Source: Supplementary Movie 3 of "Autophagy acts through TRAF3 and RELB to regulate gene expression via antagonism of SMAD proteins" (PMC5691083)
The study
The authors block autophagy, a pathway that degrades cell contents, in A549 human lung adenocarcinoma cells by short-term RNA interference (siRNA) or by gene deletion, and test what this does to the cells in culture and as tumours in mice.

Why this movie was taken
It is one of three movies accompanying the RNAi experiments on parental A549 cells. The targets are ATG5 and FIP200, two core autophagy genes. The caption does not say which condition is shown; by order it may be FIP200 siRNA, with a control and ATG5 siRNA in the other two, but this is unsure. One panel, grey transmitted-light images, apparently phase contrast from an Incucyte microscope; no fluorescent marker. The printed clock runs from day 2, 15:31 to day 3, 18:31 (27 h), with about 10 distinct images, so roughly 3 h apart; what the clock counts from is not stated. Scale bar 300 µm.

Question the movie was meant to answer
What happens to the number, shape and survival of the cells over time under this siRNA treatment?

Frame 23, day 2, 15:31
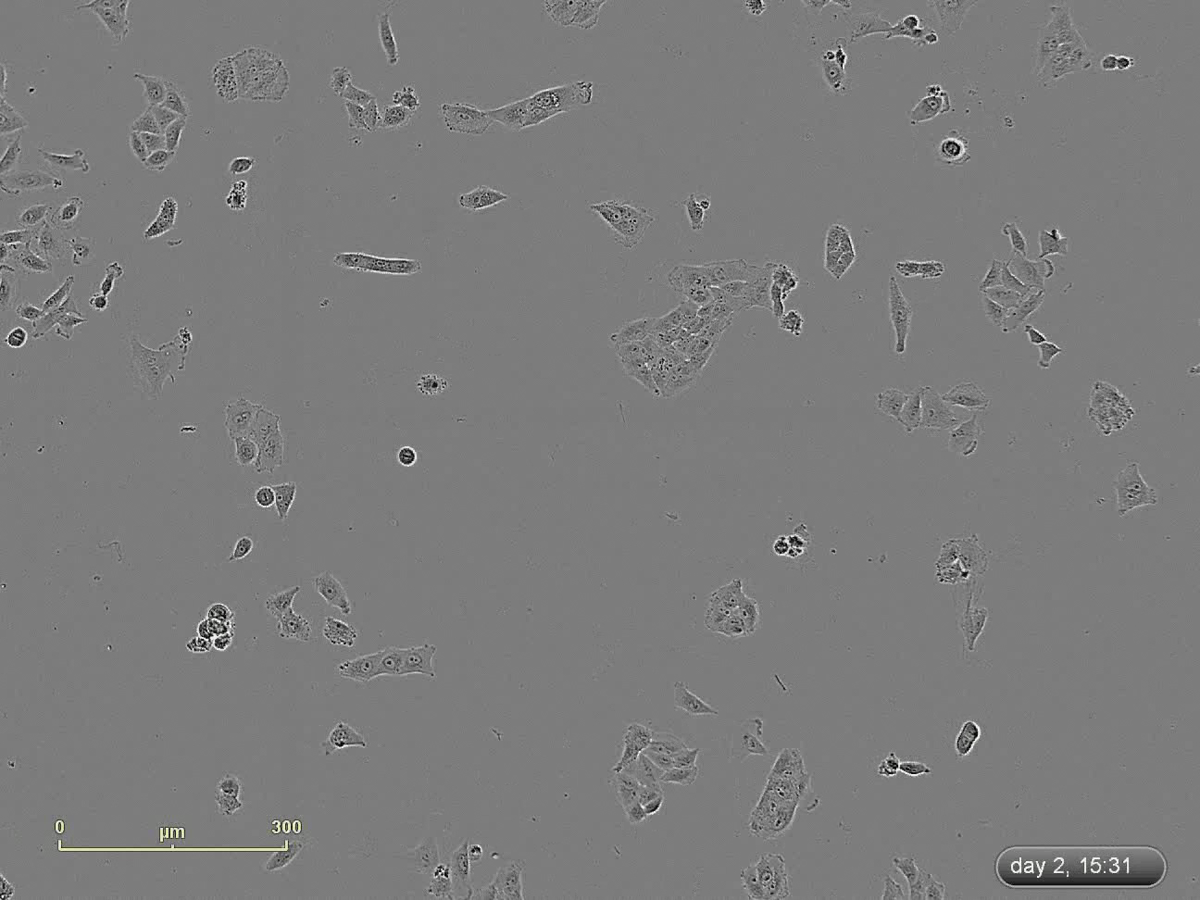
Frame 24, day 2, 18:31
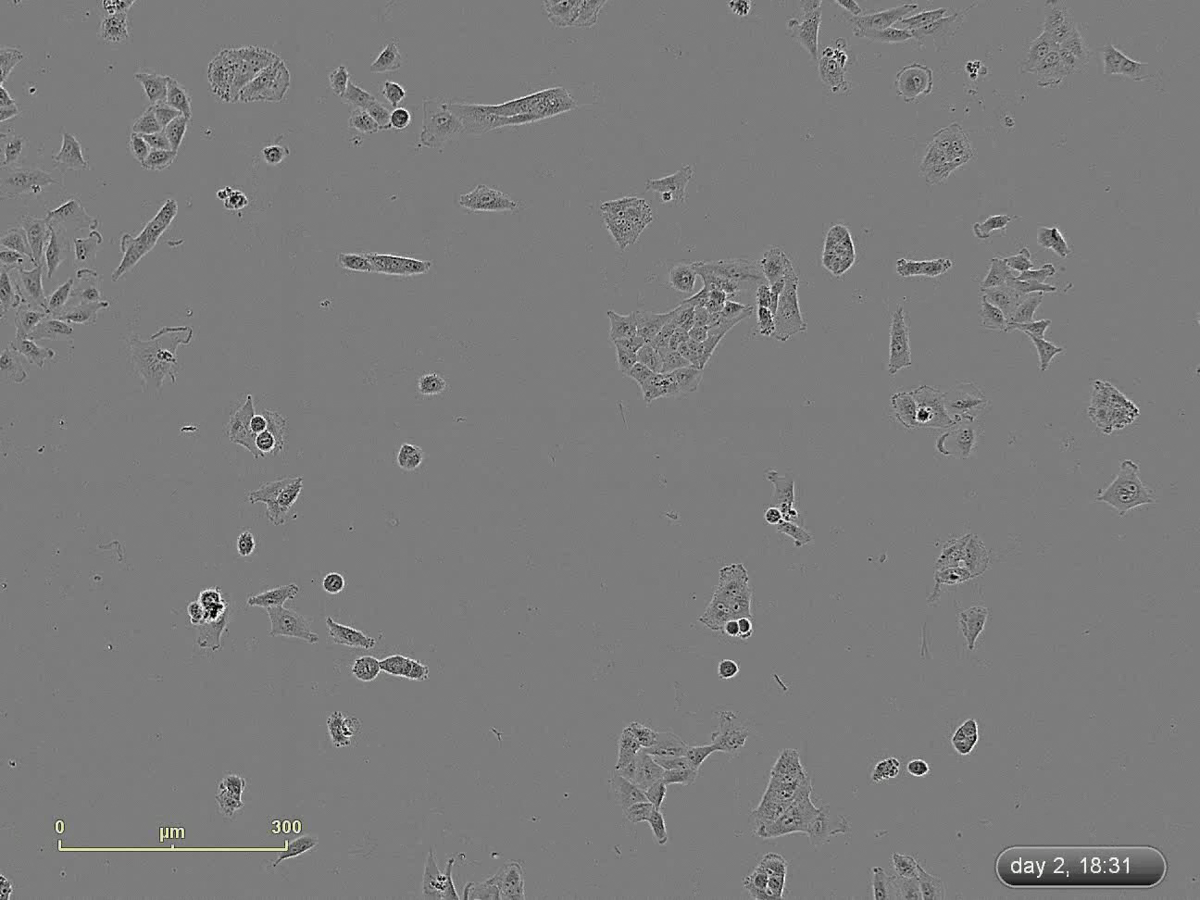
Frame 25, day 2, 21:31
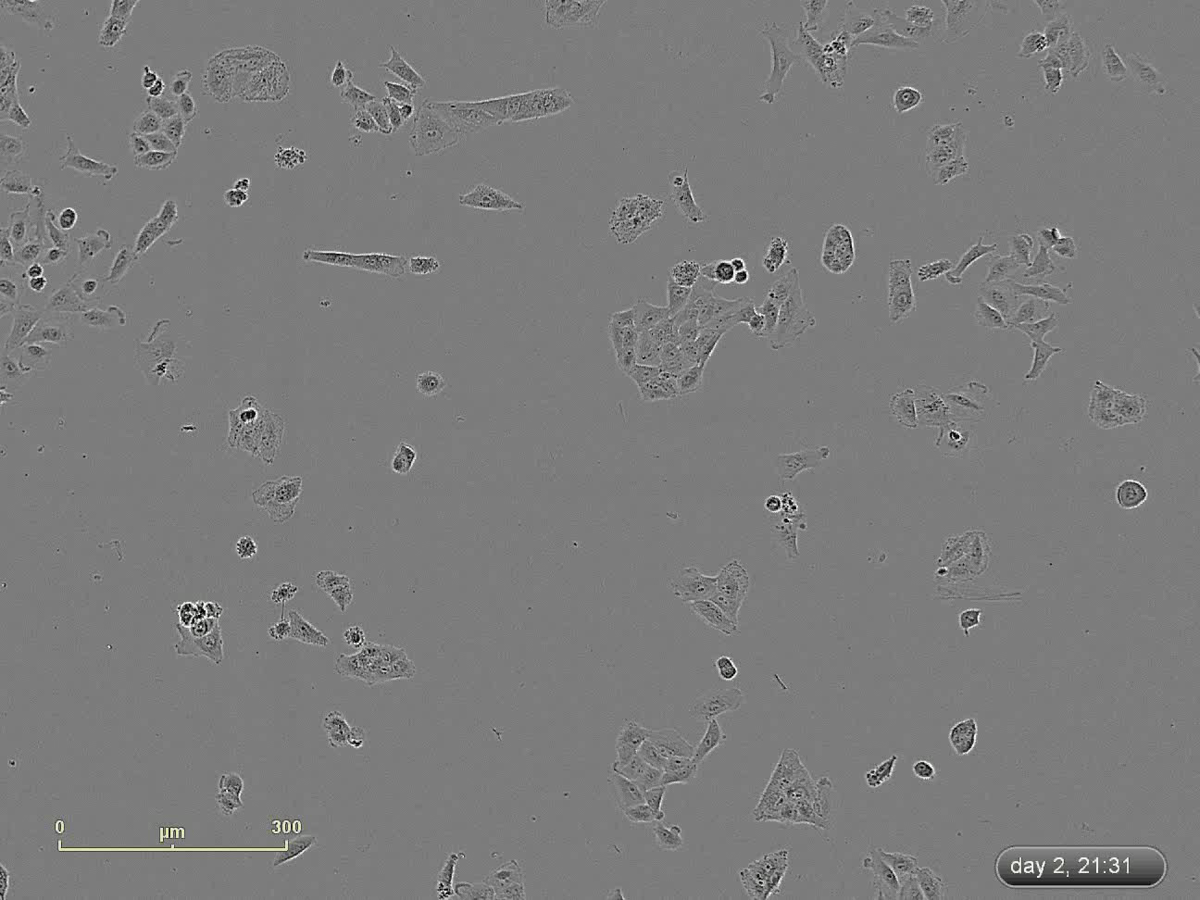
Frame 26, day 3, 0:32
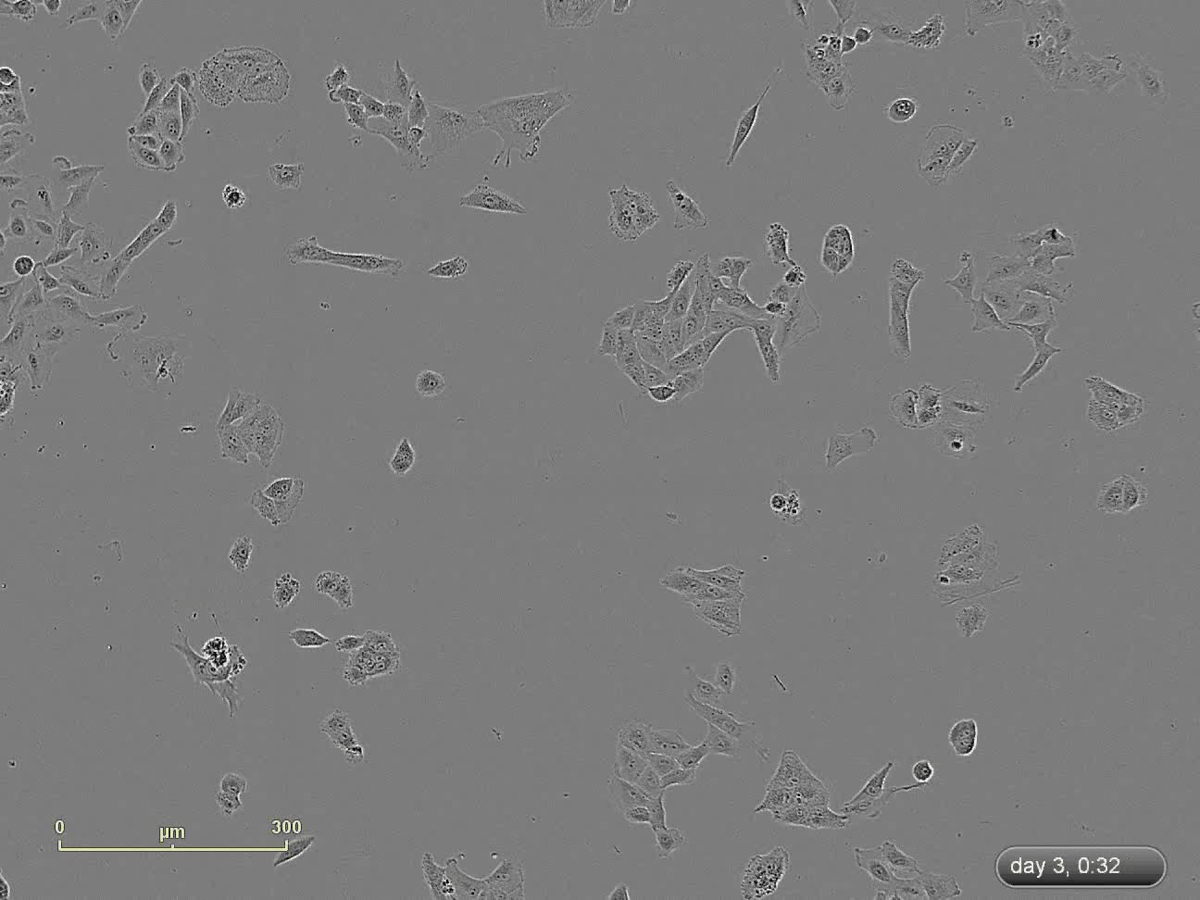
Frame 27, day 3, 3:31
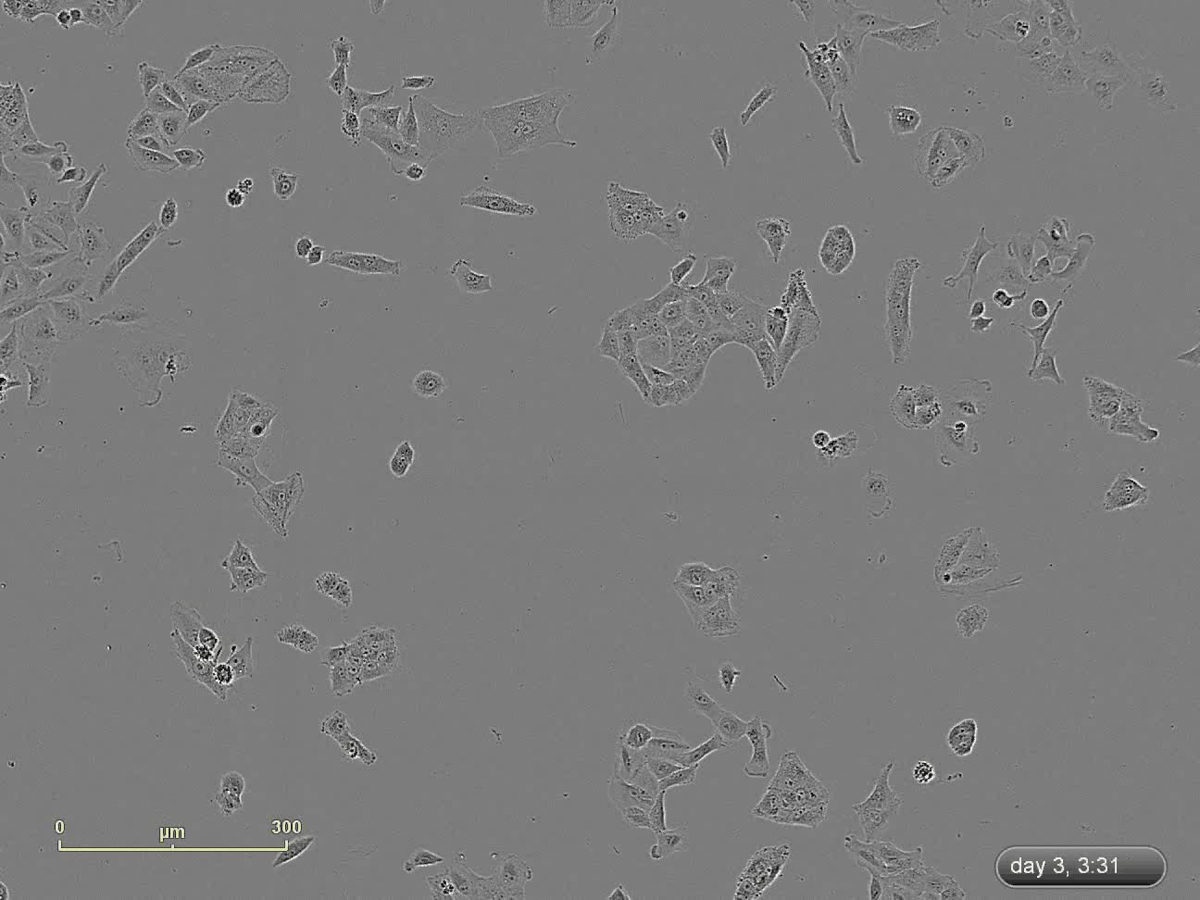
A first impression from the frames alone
A flat cell carries a beaded body over its centre for about a day, then the beads appear outside it. Seen: on day 2, 15:31 a bead-topped body sits at a corner of an angular cell. From day 2, 18:31 to day 3, 15:31 a compact dark bead cluster lies over the nuclear region while the cell spreads. At day 3, 18:31 the centre looks clear, with nuclei visible, and a similar bead cluster lies just beyond the cell's lower margin. The notes describe the flattening but not this apparent handover. Known: epithelial cells can bind and engulf apoptotic debris, and lysosomal digestion, sometimes with LC3-associated phagocytosis, needs part of the ATG machinery (ATG5), whereas FIP200 is generally dispensable for it. Inference: the cell may have captured a dying neighbour and then released it undigested. The beads could instead have ridden on the surface and slid off, or the final cluster could be new debris.

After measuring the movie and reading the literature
Flat cell collects and carries a corpse remnant
One spreading lung cancer cell touches a dead-cell remnant that had sat still on the dish for about two days, draws it in and carries it for about a day, after which the remnant most likely moves to the cell's edge; whether it was ever inside the cell was not tested, and expulsion was not seen.

The test that would decide the reader's idea, whether the remnant is inside or on top of the cell, cannot be run on these images, and the claimed release beyond the margin is not borne out. What remains is one body on one cell.

That body is real. A rounded cell present at the start breaks up in frames 3-5, and its remnant then lies at one spot for about 51 hours. At frame 23 a flat cell's lamella reaches it; three hours later it lies about 37 µm inward. Fixed marks stay put and shifts are 0-2 pixels, so drift is not the cause. The body stays over or beside the nuclei through frame 29; in frames 30-31 the nuclei are clear and it sits north of them.

In frame 32 a cluster lies about 60 µm south of the nuclei. Faint lamella texture extends to or past it, so it is at or just inside the edge. Is it the same body? Its shape matches the carried body in all 8 frames better than it matches 12 other clusters (0.42-0.64 against 0.29-0.41), but the gap is narrow and the body matches itself better still (0.51-0.75). A chance arrival so close would have about a 1.4% probability. The last step, 64 pixels, is double any earlier one. I call identity about 90% likely, not tracked.

The simplest reading is that the cell bound the remnant at its edge and carried it on its surface or in a shallow cup, as beads are carried inward on lamellipodia (PMC5299216). Uptake of dead neighbours by ordinary cells is also known. Force and topology are untested. 

In Movie 2, 12 of 12 still remnants followed were eventually moved or gone, with a live cell clearly present at the move in 7. None of the 12 showed day-long carriage ending at the edge, though crowding limits this. Contact is not always enough: one particle here was touched repeatedly and stayed. Movie 1 could not be decoded and the condition is unlabelled, so nothing links this to autophagy; a FIP200 effect would be unexpected.

The paper uses these movies only for slower growth without killing; corpse handling was not found. What is new is one time course of a known kind of event. Interest is low.

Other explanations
1. True engulfment, then undigested release (the reader's idea): about 12%. For: about 24 h within the cell's footprint with little size change, then peripheral. Against: no vacuole rim; not shown outside the margin in frame 32; separation never seen. The needed test, z-sections with a membrane or pH label, cannot be run.
2. Frame 32 cluster is new debris and the old one detached or was digested: about 8-10%. For: 3 h gap, 64 px step, and its match to the body (0.42-0.64) is weaker than the body's match to itself (0.51-0.75). Against: all 8 matches exceed all 12 controls, though narrowly; about 1.4% chance arrival; the old cluster vanishes in the same interval.
3. Autophagy-specific retention defect: under 3%. Condition unlabelled, no decoded control, capture occurs in Movie 2 too, and LC3 lipidation on phagosomes is independent of FIP200.
4. Drift, focus or splice: excluded as the cause.

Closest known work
NEAREST: PMC5299216 (opened): beads bound at the lamellipodium edge of 3T3 cells travel on the surface toward the nucleus by retrograde flow. Same: edge contact then inward transport. Differs: coated bead, no corpse, no later return to the edge.
PMC7864402 (opened in part): adherent non-professional cells enclose necrotic cells. Differs: real internalization shown.
PMC6695441 (opened in part): dead-cell uptake by 21 normal tissue lines. Differs: dyes, no carriage track.
PMC6796833 (opened in part): dead cells engulfed by live NIH3T3 peers.
PMC7448217 (opened in part): airway epithelial cells engulf apoptotic cells.
PMC5624876 (opened in part): entosis in MCF7; the inner cell left the vacuole in 4 of 13. Differs: living inner cell.
PMC5813257 (opened in part): LC3 lipidation on corpse phagosomes is independent of the FIP200-containing ULK1 complex.
LEFT AS NEW: only the single time course of pick-up, about a day of carriage, and probable edge position in this cell line.

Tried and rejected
Drift or splice as the cause: rejected with fixed marks and registration. Fresh neighbour dying at frame 23: rejected, the remnant dates from frames 3-5. Sudden loss and return of corpses in Movie 2: artefact of stage jumps at frames 9, 16, 19, 23, 27, corrected before use. 'Any contact leads to pick-up': rejected by the particle at (1055,233) in this movie, and contacts without pick-up at (431,819) in Movie 2. Other still objects in the lists, such as (228,796) and (410,437) here and (908,204), (1088,232) and (1151,553) in Movie 2, look like live, rounded or ambiguous cells and were left out of the count. Bead-bearing groups around (215,635) and (345,755) are too crowded to assign to one cell. Scale-bar colour detection failed. Dwell times per movie could not be counted reliably.

